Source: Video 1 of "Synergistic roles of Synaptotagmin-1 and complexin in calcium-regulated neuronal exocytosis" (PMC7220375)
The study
The authors use a cell-free, reconstituted single-vesicle assay with purified proteins to ask how Synaptotagmin-1 and Complexin affect SNARE-driven vesicle fusion, with and without calcium. Small unilamellar vesicles are added from above to a lipid bilayer that spans 5 µm holes in a silicon chip and contains pre-assembled t-SNAREs (Syntaxin1 and SNAP-25).

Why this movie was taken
It is the SNARE-only condition, for comparison with vesicles that also have Synaptotagmin-1, Complexin or both. The vesicle carries VAMP2 only (vSUV); no calcium is added. The vesicle membrane contains the fluorescent lipid ATTO647N-PE, so the signal follows vesicle lipid, which can spread into the bilayer if the membranes merge. The signal is shown in red, presumably this dye. Single panel, Leica confocal scanning microscope, 7 frames per second (about 150 ms per frame), 37°C. The white circle marks one hole with its 5 µm suspended bilayer. No clock is printed; some file frames are repeats.

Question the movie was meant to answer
How does a vesicle carrying only VAMP2 behave at the t-SNARE bilayer, and what happens to its fluorescence over time?

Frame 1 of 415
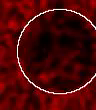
The suspended bilayer carries the target half of a fusion machine, Syntaxin1 paired with SNAP-25, and at this moment it appears to be waiting for a vesicle. An incoming vesicle brings the other half, VAMP2. In other work, VAMP2 zippers with the t-SNAREs from its membrane-distal N-terminus toward the membrane, forming a four-helix bundle whose folding energy pulls the two bilayers together and can merge them. At synapses, Synaptotagmin-1 and Complexin control when this assembly is allowed to finish. Here both are absent and no calcium is added, so the experiment asks what the SNAREs do unrestrained: whether the vesicle binds, whether it stays mobile or halts, and how long it waits before fusing, if it fuses. ATTO647N-PE separates these outcomes, since a docked vesicle keeps its dye in a compact spot, whereas merger should let the lipid diffuse away into the bilayer.

No vesicle is clearly docked yet: the membrane within the hole gives only weak, patchy signal, and a slightly brighter patch near its edge is too close to the noise to call a vesicle. The chip around it is brighter, probably from labelled vesicles or lipid on its surface, though background light could contribute.

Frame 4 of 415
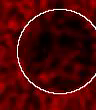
The bilayer shows no new vesicle arrival, docking or lipid release, and these frames cannot tell us whether the system was really at rest. The weak patches in the hole and on the surrounding chip keep the same pattern down to the noise, so this is most likely one exposure repeated in the file rather than successive samples of the membrane. ATTO647N-PE in a fluid bilayer, or in vesicles drifting above it, would be expected to give at least a different photon noise pattern in each new scan.

The brighter patch near the hole's edge therefore gains no support from staying put: its persistence is not evidence of a vesicle held by VAMP2 pairing with the t-SNAREs. It remains unresolved until a fresh scan shows whether it stays, moves or vanishes, and no docking or waiting time can be counted from this interval.

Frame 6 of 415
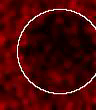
The bilayer still shows no vesicle clearly bound by its t-SNAREs and no release of lipid dye, and this time the evidence comes from a fresh scan. The grain changes across both chip and hole, while the membrane stays as dim as before, with no compact bright spot and no spreading ATTO647N-PE that would report merger.

The earlier faint patch is gone from its place near the hole's edge, which argues against a vesicle held immobile there by VAMP2 pairing with Syntaxin1/SNAP-25. A similarly weak patch now lies roughly 0.7 µm away. If it is the same vesicle, it is moving more slowly than a freely diffusing vesicle typically would in about 150 ms, perhaps because it is loosely tethered to the fluid bilayer. Both patches are barely above the surrounding fluctuations, however, so unrelated noise is at least as likely, and the docking clock has not started.

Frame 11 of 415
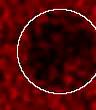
The t-SNARE bilayer still holds no vesicle that can be called docked, and no release of vesicle lipid into it can be seen. This interval adds essentially one new view of the membrane, because its later frames repeat the same scan. The hole remains about as dim as before, though this is weak evidence on merger, since a single vesicle's ATTO647N-PE would be hard to detect once spread through the whole bilayer.

The weak patch seen earlier near the hole's edge is no longer in the same place, and two or three equally faint patches now lie nearby, the closest about 0.7 µm away. A vesicle loosely tethered by partly paired SNAREs, or by lipid contact alone, could plausibly shift that far between scans while sliding over a fluid bilayer. With several candidates of similar brightness, though, any track could be a chance link between noise peaks. A vesicle immobilised by VAMP2–t-SNARE pairing should instead reappear at one spot in successive fresh scans, and none does so yet.

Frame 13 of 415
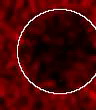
The t-SNARE bilayer still holds no clearly docked vesicle. In this fresh scan, the faint patches that lay near the hole's edge have not stayed in place, and a comparable one sits about 1.2 µm from the brightest of them, also near the edge. The growing separation and the similar flicker across the chip favour noise over a sliding vesicle, and nothing persists as VAMP2–t-SNARE capture would require. The bilayer is probably still waiting for a VAMP2 vesicle to diffuse down to it.

The hole staying dim does not by itself exclude a fusion. If the vesicle is about 50 nm across, as is typical of small unilamellar vesicles, its lipid would be diluted more than a thousandfold across this bilayer, and in a fluid membrane it could spread about a micrometre within one scan. The telling sign of fusion would be a compact docked spot that suddenly disperses, and no such spot has appeared.

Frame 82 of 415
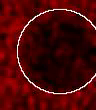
A VAMP2 vesicle visits the t-SNARE bilayer in this interval and is gone again by its end. A compact spot, well above the flicker, appears in the hole about a second after the last note, shifts about 1.2 µm by the next scan, is faint or missing in the one after, then reappears about 0.2 µm from where it was and moves nearly 1 µm toward the hole's margin. If this is one vesicle, it stayed near the membrane for about 0.6 s. A free vesicle about 50 nm across would diffuse roughly 2 µm in each 150 ms scan and soon leave focus, so repeated sightings suggest a loose hold by a few VAMP2–t-SNARE pairs or by lipid contact. Separate vesicles passing one after another cannot be excluded.

The vesicle was not seen to fuse. In the scan after its last sighting, no spreading cloud of ATTO647N-PE replaces it there, so it more likely let go or left the focal plane, although merger between scans could have been missed. About half a second later a broader, dimmer patch over a micrometre wide appears near the middle of the hole for one scan. It may be a vesicle passing out of focus, since no compact spot preceded it at that place, and the bilayer ends the interval dim.

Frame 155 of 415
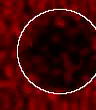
The t-SNARE bilayer is probably waiting for another vesicle to reach it, because through this interval of about 2.5 s it stays dim, with no compact bright spot held on it. Capture can only start at very short range: VAMP2 and its t-SNARE partners reach about 10-20 nm at most, so a vesicle must first diffuse almost into contact. Here it also lacks Synaptotagmin-1, which in other assays can help bind vesicles to acidic lipids. The empty wait therefore says little about how fast the SNAREs work once engaged.

One faint patch just inside the hole's rim recurs within about 0.1 µm in the last two fresh scans, as an arrested vesicle would. It is no brighter than the chip's flicker, however, and a similar patch elsewhere in the hole disappeared between the same scans, so chance is likelier. Only continued recurrence would make it a docked vesicle. Nothing seen here indicates fusion.

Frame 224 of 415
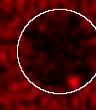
A VAMP2 vesicle has probably been captured by the t-SNARE bilayer: a compact spot, far brighter than the flicker, appears early in this interval and is found again in every one of about 14 fresh scans up to now, close to 1.9 s. It is first seen about 0.9 µm inside the hole's margin.

The captured vesicle stays mobile. It wanders back and forth within about 1.3 µm of the margin, mostly 0.1-0.7 µm per scan and once about 1 µm, which corresponds to roughly 0.5 µm²/s. That is far slower than a free vesicle, and slower than the 2.2 µm²/s measured for lipid in such bilayers (PMC6349546). SNARE pairing is the likely link, though lipid contact alone remains possible. Capture need not pin a vesicle, because Syntaxin1/SNAP-25 can diffuse in the bilayer and carry it along; in the same kind of assay virtually every docked VAMP2-only vesicle was mobile (PMC6349546).

The vesicle still holds its ATTO647N-PE in a tight spot, so it has not merged. It dims for about two scans and then recovers fully, probably by leaving and regaining focus, because lipid lost by merger would not come back. A second spot about 2.5 µm away, seen in one scan only, was probably another vesicle passing.

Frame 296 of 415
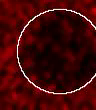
The SNAREs have most likely driven the captured VAMP2 vesicle to fuse, about 0.6 s after the last note. It lingers two more scans near the margin and then appears further into the hole, brighter than at any time before. In the next scan the compact spot is replaced there by a dimmer cloud, about 1.4 µm across and less than half as bright at its peak, and one scan later little remains. That is the order expected when vesicle lipid pours into a fluid bilayer: in the same kind of assay, fusion shows as a burst and then dispersing dye (PMC6349546). Counted from its first appearance, the vesicle waited about 2.5 s, with no calcium and no Synaptotagmin-1 or Complexin to restrain zippering.

Detachment or bleaching should dim the spot without widening it; a vesicle blurred as it left focus could imitate one such scan. No spot of reduced brightness stays behind, which argues against merger of the outer leaflet alone, since the inner leaflet would keep its dye. The last move, about 1.7 µm, is much longer than the others, so the vesicle that fused may have been a second one, or the same one more loosely held.

Faint spots seen for a scan or so later are no stronger than the chip's flicker and may be noise or passing vesicles.

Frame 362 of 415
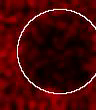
The t-SNARE bilayer remains without a docked vesicle: through this whole interval, about 2.3 s, no spot as bright as the captured vesicle returns. This makes a momentary excursion out of focus less likely as the cause of its loss, and fits the dispersal of its lipid just before, because fusion cannot be undone.

After fusion, its VAMP2 is now probably in the bilayer, with the engaged copies locked to Syntaxin1/SNAP-25 in same-membrane complexes. Nothing listed here (no NSF or α-SNAP) would take them apart, but one vesicle would probably use few t-SNAREs and leave the bilayer able to capture another. The released ATTO647N-PE leaves no visible trace, as expected once one vesicle's lipid is diluted over the hole.

A faint patch in the hole recurs within about 0.3 µm over three scans, then vanishes. It is no stronger than the chip's flicker, so noise is likelier than a second, briefly docked vesicle.

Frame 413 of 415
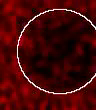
The t-SNARE bilayer shows no new capture: across the last dozen or so fresh scans, faint patches come and go in the hole, including near its rim, but none clearly exceeds the chip's flicker or persists as a compact spot. Nothing like the earlier vesicle has returned in the roughly 6 s since its lipid dispersed, so the loss is lasting, as fusion would make it.

Fusion remains the best reading because the compact spot widened into a fading cloud instead of simply going out. In other work, fully zippered SNAREs hardly come apart without NSF, which also makes release of a fully engaged vesicle unlikely. The empty membrane does not mean the t-SNAREs are spent; more probably no other vesicle has come close enough to be caught.

The result is that, without Synaptotagmin-1 or Complexin, a vesicle stayed mobile on the membrane, kept its dye for more than 2 s and then very probably fused without calcium, with no stable arrest seen.

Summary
SNAREs fuse membranes when VAMP2 on the vesicle zippers with Syntaxin1/SNAP-25 on the bilayer. Without Synaptotagmin-1 or Complexin, nothing here should organise or restrain that assembly. Times below assume one scan per 150 ms, about 14 s in all.

At about 1.5-2 s (frames 43-60) a VAMP2 vesicle visited the t-SNARE bilayer for roughly half a second and left without a visible spread of lipid. The membrane then stayed empty until about 5.7 s (frame 168), when a compact spot appeared near the hole's margin. It was present in every scan up to frame 236 (about 8.1 s), wandering over the membrane, usually by about half a micrometre per scan. At frame 240 it was replaced by a dimmer, broader cloud at its last position, which had almost gone one scan later. This is very probably fusion, about 2.5 s after capture. No vesicle was clearly captured in the remaining 6 s.

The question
A vesicle carrying only VAMP2 associates with the t-SNARE bilayer without stopping, keeps its dye in a compact spot for more than 2 s, then very probably fuses without calcium. Its ATTO647N-PE brightens in the last scan, spreads to about 1.4 µm in the next, and then fades as it dilutes into the membrane. The delay is in the range reported for such vesicles, which were nearly all mobile and fused with a half-time near 1 s (PMC6349546). One vesicle cannot give a typical waiting time. A single blurred scan before loss cannot wholly exclude departure out of focus. The companion movie labelled as containing Complexin appears to show these same scans, so it offers no independent comparison.

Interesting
1. The captured vesicle diffused at roughly 0.5 µm²/s, slower than a free vesicle and slower than lipid in such bilayers (2.2 µm²/s, PMC6349546). It may be tethered by a few SNARE complexes that move with it, or held by lipid contact. Slowed motion is fairly secure; the tether is not. Protein-free vesicles, or t-SNAREs blocked with soluble VAMP2, would test this.

2. Just before its lipid dispersed, the vesicle jumped about 1.7 µm and had its largest total signal. The brightening may be the start of merger or better focus. The jump is too long for its earlier diffusion, so either its hold loosened or a second vesicle was the one that fused. Confidence is low; faster imaging with separate lipid and content dyes would help.

3. The first visitor left within about half a second, while the later one stayed over 2 s and fused. Perhaps the first made only lipid contact or partial SNARE contact, and the second formed enough complexes to commit. This is a guess; comparing visit lengths with and without blocked t-SNAREs would test it.

